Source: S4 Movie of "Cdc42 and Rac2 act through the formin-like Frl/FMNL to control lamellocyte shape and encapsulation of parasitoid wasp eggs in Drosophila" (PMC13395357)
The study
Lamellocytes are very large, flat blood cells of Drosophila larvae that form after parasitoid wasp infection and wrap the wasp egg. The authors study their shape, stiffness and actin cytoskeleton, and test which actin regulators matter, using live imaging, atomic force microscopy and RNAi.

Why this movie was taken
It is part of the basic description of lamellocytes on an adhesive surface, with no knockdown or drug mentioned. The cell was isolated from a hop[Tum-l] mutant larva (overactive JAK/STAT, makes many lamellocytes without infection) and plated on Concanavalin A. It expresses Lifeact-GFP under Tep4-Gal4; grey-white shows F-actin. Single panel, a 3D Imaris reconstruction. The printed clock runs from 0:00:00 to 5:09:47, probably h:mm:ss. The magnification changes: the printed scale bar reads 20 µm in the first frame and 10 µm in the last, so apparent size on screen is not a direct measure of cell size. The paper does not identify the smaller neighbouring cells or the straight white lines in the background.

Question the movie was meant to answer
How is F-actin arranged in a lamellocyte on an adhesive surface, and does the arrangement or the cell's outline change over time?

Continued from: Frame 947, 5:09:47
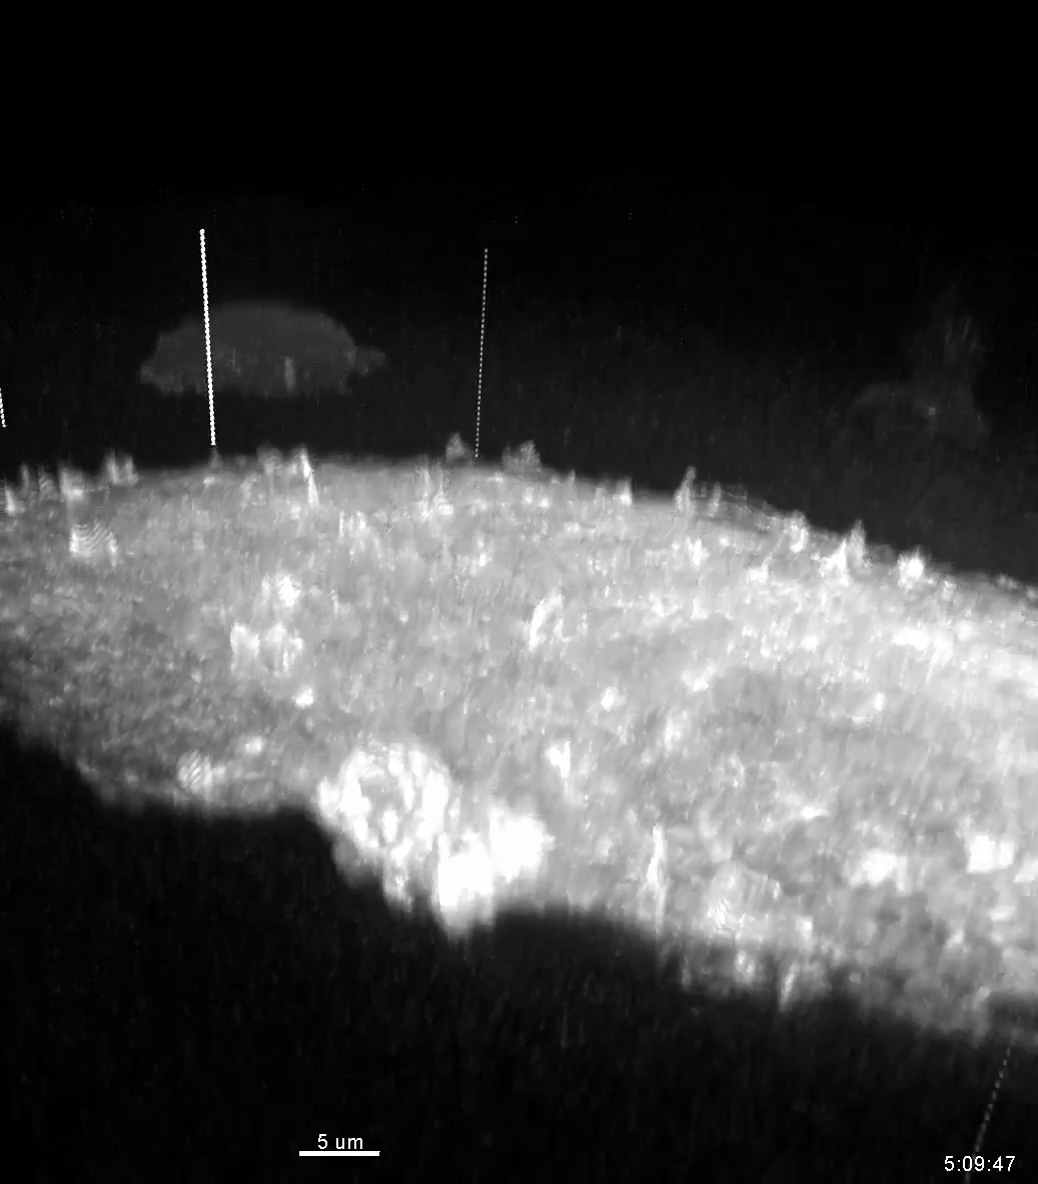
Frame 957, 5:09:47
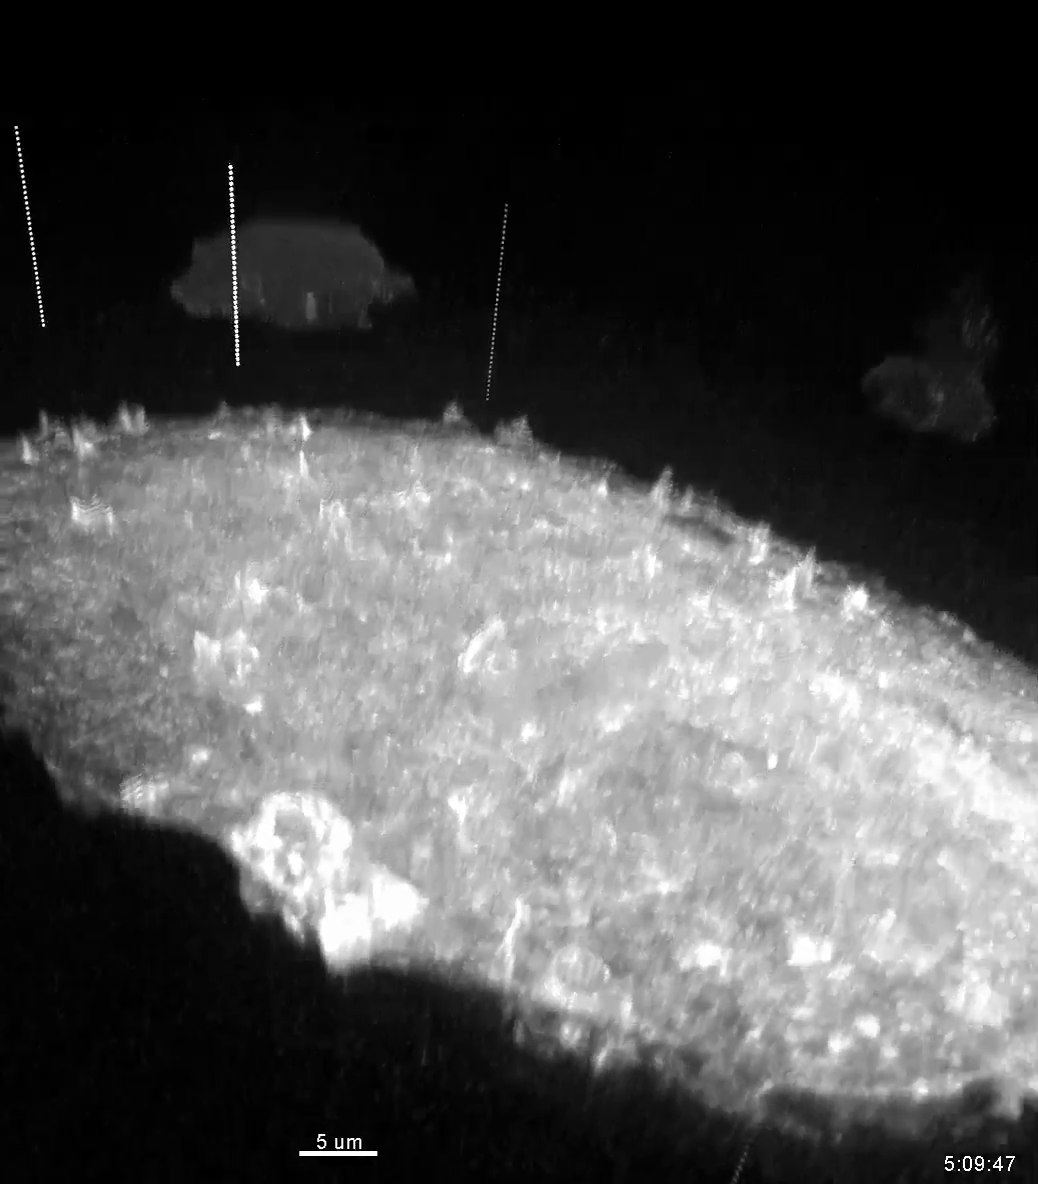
The lamellocyte has not changed: the clock still reads 5:09:47 and the view only tilts further toward the upper surface, so the broader-looking sheet is not spreading.

The higher view favours a cup-like or curled fold on the ruffle side nearer the tapered end, because F-actin there now forms a nearly complete ring about 7 to 8 µm across around a dim centre. The dense side now looks like one angular patch, so my two-lobe reading depended on viewing angle and gives only weak support for packed folds. Farther along the flank, a striped mound near the margin now shows a round outline about 3.5 µm across, possibly a smaller cup or a blister.

More of the near margin comes into view, with a thin actin-rich line at least 15 µm long and a dim fringe outside it. As at the start, this could be a bundle or fold just inside a thin lamella. Mid-sheet, smooth dimmer patches interrupt the mesh, probably where the cortex has less F-actin or fewer folds.

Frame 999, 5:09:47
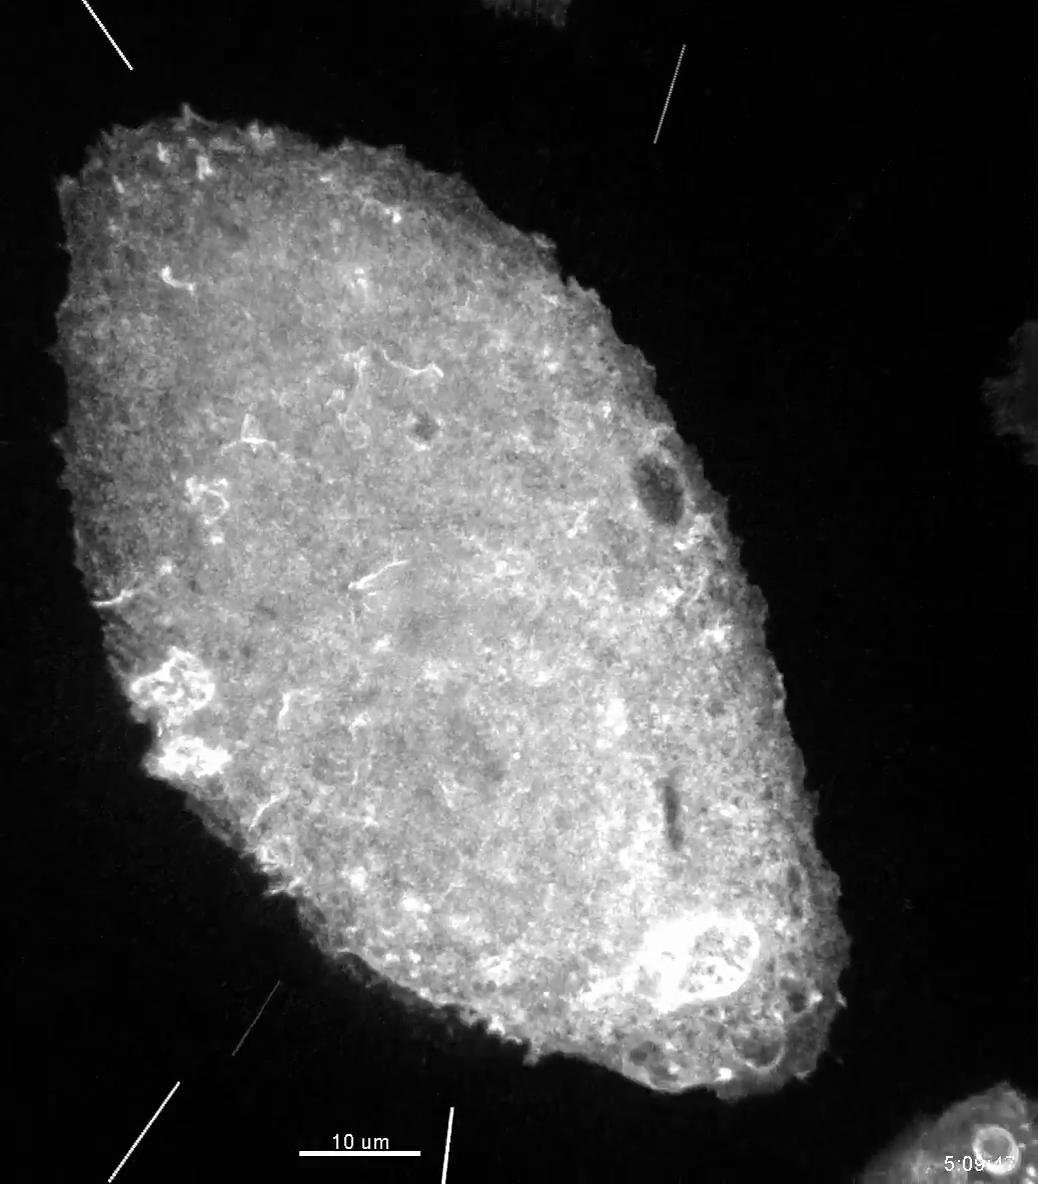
The lamellocyte has not changed in this interval: the clock stays at 5:09:47 while the view turns to almost overhead. That view brings back the whole cell and shows a slow, modest net spreading since the start. It is about 98 by 54 µm, against roughly 95 by 49 µm, and covers about 12% more area, while keeping its spindle shape. Relative to the oval and slit, the gain lies mainly along the ruffled flank and at the end facing the round neighbour, by about 3 to 4 µm. As the outline was steady until 1:40, most of it came later. The slit is still about 6 µm long and the oval about 4 by 6 µm, so these features outlast the strands. F-actin remains a fine mesh with scattered short folds and no long stress fibres.

From above, the flank ruffle is two separate clusters, each about 7 µm across. The cup-like side contains several small loops, so it is probably a convoluted group of folds and not one simple cup.

Beyond the slit, the end facing the round neighbour carries an actin-rich ring about 8 by 10 µm, now filled with smaller loops. It lies about 12 µm from the slit's centre, close to where the ring closed at 1:35, so it may be the same structure or a rebuilt one; the site was out of view in between. Smaller actin-rimmed hollows nearby could be circular ruffles or vacuoles.

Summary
The lamellocyte keeps a broad, adherent sheet while continually rebuilding its F-actin-rich surface. At 0:00:00 it is already spread on Concanavalin A, with a fine continuous F-actin mesh, short branching strands and a scalloped margin. By 0:52 nearly all the strands have been replaced. Between 1:28 and 1:30 some change within about a minute, while their neighbours persist, so control is probably local. Larger structures last longer: from about 0:50 an actin-rich arch builds beside the slit and closes into a ring about 9 by 5 µm by 1:35.

Side views from 1:39:48 show that many strands are raised folds, although axial blur exaggerates their height. One flank ruffle repeatedly builds and loses upright folds: two large ones collapse in turn by 2:20:33, new ones grow by 2:54, and one side stays actin-rich from about 4:19. Branched-actin assembly is a probable driver, but no regulator was tested here.

At 5:09:47 the cell is about 98 by 54 µm, against 95 by 49 µm at the start, with about 12% more area. A mesh that persists while its folds turn over could keep a capsule-forming cell spread yet adaptable, though this is a guess.

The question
The movie answers this largely: clearly for overall organisation and outline, less so for fine structure. F-actin forms a dense mesh with short folds or strands, and no long stress fibres are visible in this cell (0:00:00, 0:57:18, 5:09:47). Some other hop[Tum-l] lamellocytes on Concanavalin A, in a companion movie, do carry long actin cables, so this layout is not universal. The strands change within minutes, and the oblique and side views (1:39:48, 4:02:38) favour folds over flat bundles for many of them. The outline keeps its shape within about 2 µm until 1:40, then spreads modestly by 5:09:47, while ruffles, scallops and the smooth rim are remodelled.

Without a membrane marker, folding and actin assembly cannot be separated. Side views hide much of the margin after 1:39:48, so the time course of the spreading is unknown. This is one hop[Tum-l] cell, without a wasp egg, and Lifeact can itself affect actin [PMC6397297].

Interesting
1. The flank ruffle has a fixed address. It lies about 41 µm from the slit at both 0:57:18 and 5:09:47, although its folds turn over. A local adhesion or signalling site could keep reactivating assembly; in other cells, circular ruffles pinned at the cell edge outlive free ones [PMC5481797]. I am fairly sure of the position, not the cause. Imaging active Rac, SCAR/WAVE and integrin with F-actin, then inhibiting Arp2/3, would test it.

2. Two actin-poor features are long-lived. The slit is present at the start and end. The oval is already faintly visible at 0:00:00 and sharpens over the first 25 minutes; the two stay about 27 µm apart. The oval may be a vacuole and the slit a crease or gap. Persistence is well supported, identity is not. Membrane, lysosomal and fluid-phase dyes would help.

3. A large actin ring forms beyond the slit, toward the round neighbour. It is absent at the start, grows from a patch at about 0:50, closes by 1:35, and a ring of about 8 by 10 µm is at nearly the same place at 5:09:47. A long-lived circular ruffle is likely; an uptake cup or a fold around an attached object is possible. I am confident of its formation, less so that it is one structure throughout, because it was out of view in between. Overhead imaging with labelled dextran and differently labelled neighbours could distinguish these.

